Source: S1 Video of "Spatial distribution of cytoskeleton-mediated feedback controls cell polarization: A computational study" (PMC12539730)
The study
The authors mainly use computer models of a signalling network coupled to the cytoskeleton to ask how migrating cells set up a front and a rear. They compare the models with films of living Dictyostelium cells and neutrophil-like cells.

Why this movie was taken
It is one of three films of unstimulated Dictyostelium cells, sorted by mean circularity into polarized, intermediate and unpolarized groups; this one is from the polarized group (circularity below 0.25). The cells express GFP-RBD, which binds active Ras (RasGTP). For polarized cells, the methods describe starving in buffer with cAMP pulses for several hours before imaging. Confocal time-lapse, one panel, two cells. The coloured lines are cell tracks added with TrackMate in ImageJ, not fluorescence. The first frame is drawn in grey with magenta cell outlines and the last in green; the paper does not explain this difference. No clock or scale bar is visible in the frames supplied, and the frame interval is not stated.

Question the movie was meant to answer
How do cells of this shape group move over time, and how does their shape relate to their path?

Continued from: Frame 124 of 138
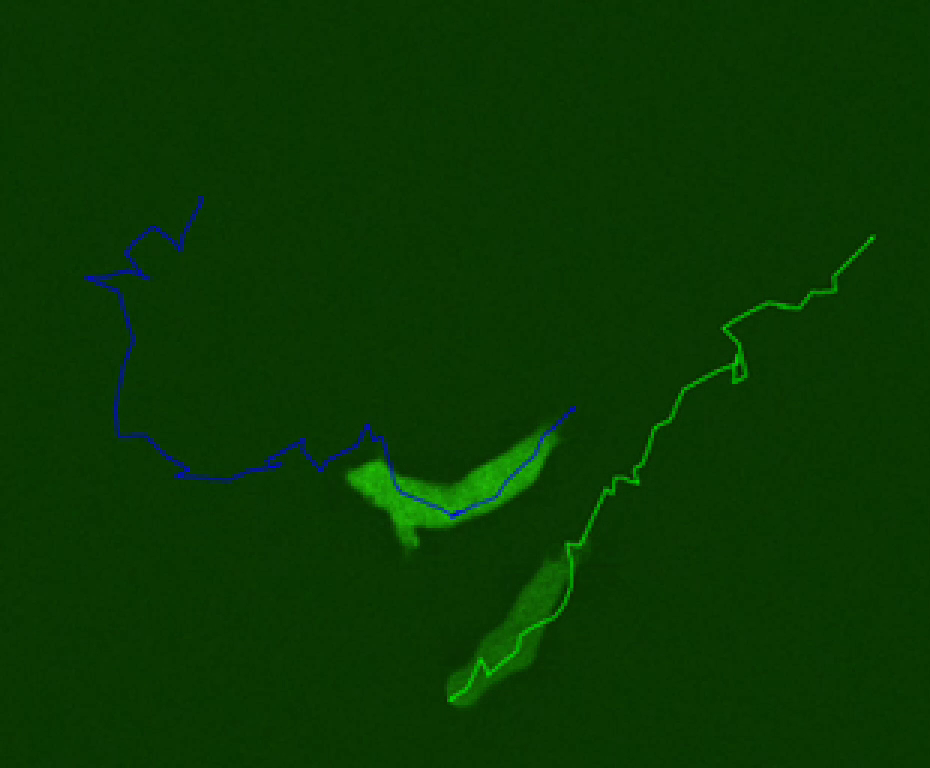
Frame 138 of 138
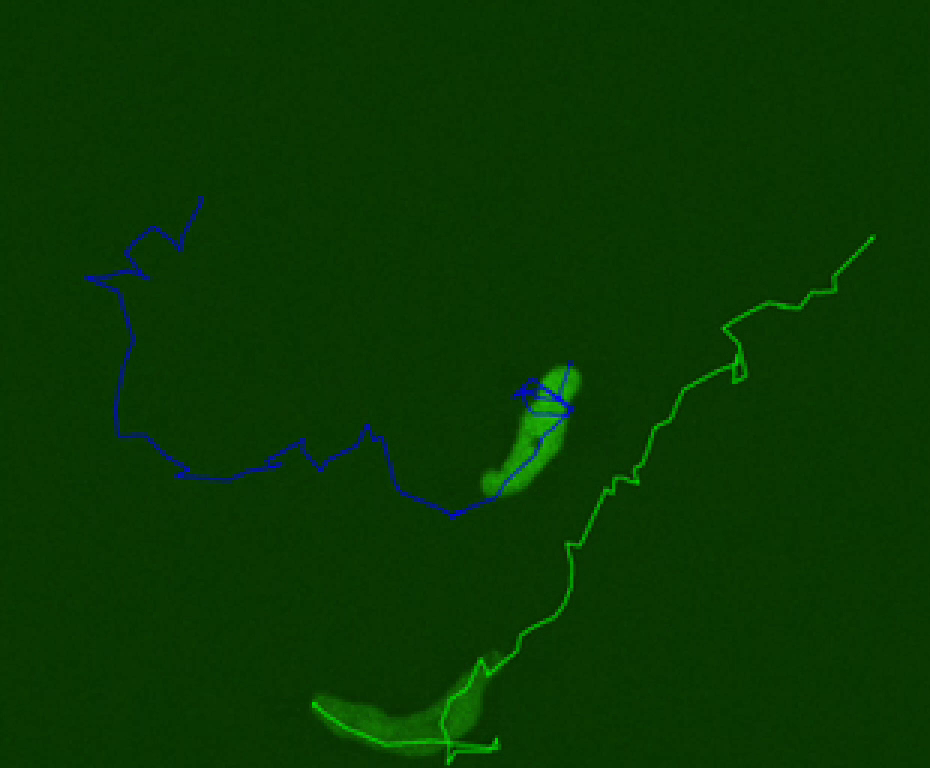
The brighter cell's stalled front keeps searching while its rear catches up. The tip track darts between neighbouring points just ahead of the cytosol, where only a dim fringe shows, until a rounded, filled lobe pushes out more steeply. Some of the zigzag may be tracking error on that faint edge. The losing prong vanishes, and the tail snaps up to about where the prong stood, moving for two frames at two to three times its earlier pace, then creeps forward. Adhesion release under rear contraction could explain the jump, though neither is labelled.

The fainter cell's front first spreads toward one corner, then the opposite arm fills and lengthens into the new axis. Its vacuole-bearing tail narrows and follows the old course. The lowest part of this front skirts the field edge here, but the outlined version showed the same turn well inside the field: there, too, one corner was absorbed while the other arm grew, so no further competitor was hidden in that plane.

Still without a clear RasGTP crescent, both cells keep one front and one rear through sharp turns: elongation here goes with persistent polarity, not a straight path.

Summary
These amoebae crawl by repeatedly renewing protrusions at one established front and pulling in one rear. In other work, Ras, PI3K and Rac signalling with branched actin drives such fronts, while myosin II contracts the rear; only the RasGTP reporter is imaged here. Times are frame numbers, as no interval is given.

Frames 1–69 show the migration and frames 70–138 replay it, stretched by about a tenth along one axis, so there are two cells, each observed once. The brighter cell forks its front by frame 16, resolves the fork by 25, and makes a sharp turn completed by 36. It shortens behind a stalled front and forks again by 51, then resolves that fork by 68 and steers partly back toward its starting side. The fainter cell steers early, then alternates stalls and surges along nearly one heading until it turns sharply by frame 68. Both rears follow their fronts with a delay. Neither cell visibly reverses, and RBD stays mostly cytosolic.

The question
The movie answers partly. These elongated cells travel far while keeping one front and one rear, but they need not travel straight. From cell centres (frames 1–69), the fainter cell's net displacement is more than nine-tenths of its path length; the brighter cell's is about half. In the companion films, centroid tracking gives roughly 0.4–0.5 for the intermediate cell and 0.1–0.2 for the unpolarized one, which ends less than one cell width from its start. The polarized cells therefore clearly outrun the unpolarized one, but the brighter is hardly straighter than the intermediate cell. Shape records recent steering: forks mark competing protrusions, rods mark runs or completed turns, and L-shapes mark a front already turned while the tail keeps its old course (fainter cell, frame 69). Such tip splitting is known to become more common with starvation and to favour persistence [PMC2920832]. The tip tracks zigzag far more than the centre tracks (frames 88, 138). One or two cells per group cannot establish a relation between circularity and persistence.

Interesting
1. Winning branches often start dim and brighten later; around frames 51–68 the dim branch beats a bright prong. In three such episodes the brighter cell's reporter signal in the section drops by about two-fifths and then mostly or fully returns, so the branch probably leaves the focal section or thins, then settles back. The sequence is fairly certain; whether actin-dense tips also exclude cytosol is not known. Image an actin marker with a volume dye in 3D.

2. Front and rear advance out of step: the brighter cell roughly halves its length behind a stalled front by frame 68, partly by leaving the section, and its tail snaps forward at frames 57–59 and again in the replay of the same event. Tension and adhesion may set a stretch-and-release cycle. I am confident of the uncoupling, less so of the cause. Combine myosin II imaging and traction force microscopy with myosin inhibition.

3. Polarity persists without a resolved RasGTP crescent. The same kind of reporter does show bright edge patches in the companion films: in 28 of 102 frames of the intermediate cell and 89 of 105 of the unpolarized cell, against at most one usable frame of the brighter cell here. Absence is therefore not simply a failed reporter, although differences in focus, expression or magnification remain possible. In other work, Ras patches arise without an intact actin cytoskeleton, which may instead stabilize them at a front [PMC6432713]; here the cytoskeleton may hold the axis while Ras activity is brief or weak. My confidence is low to moderate. Image RBD with a membrane marker by TIRF, then inhibit Ras briefly and see whether the axis survives.

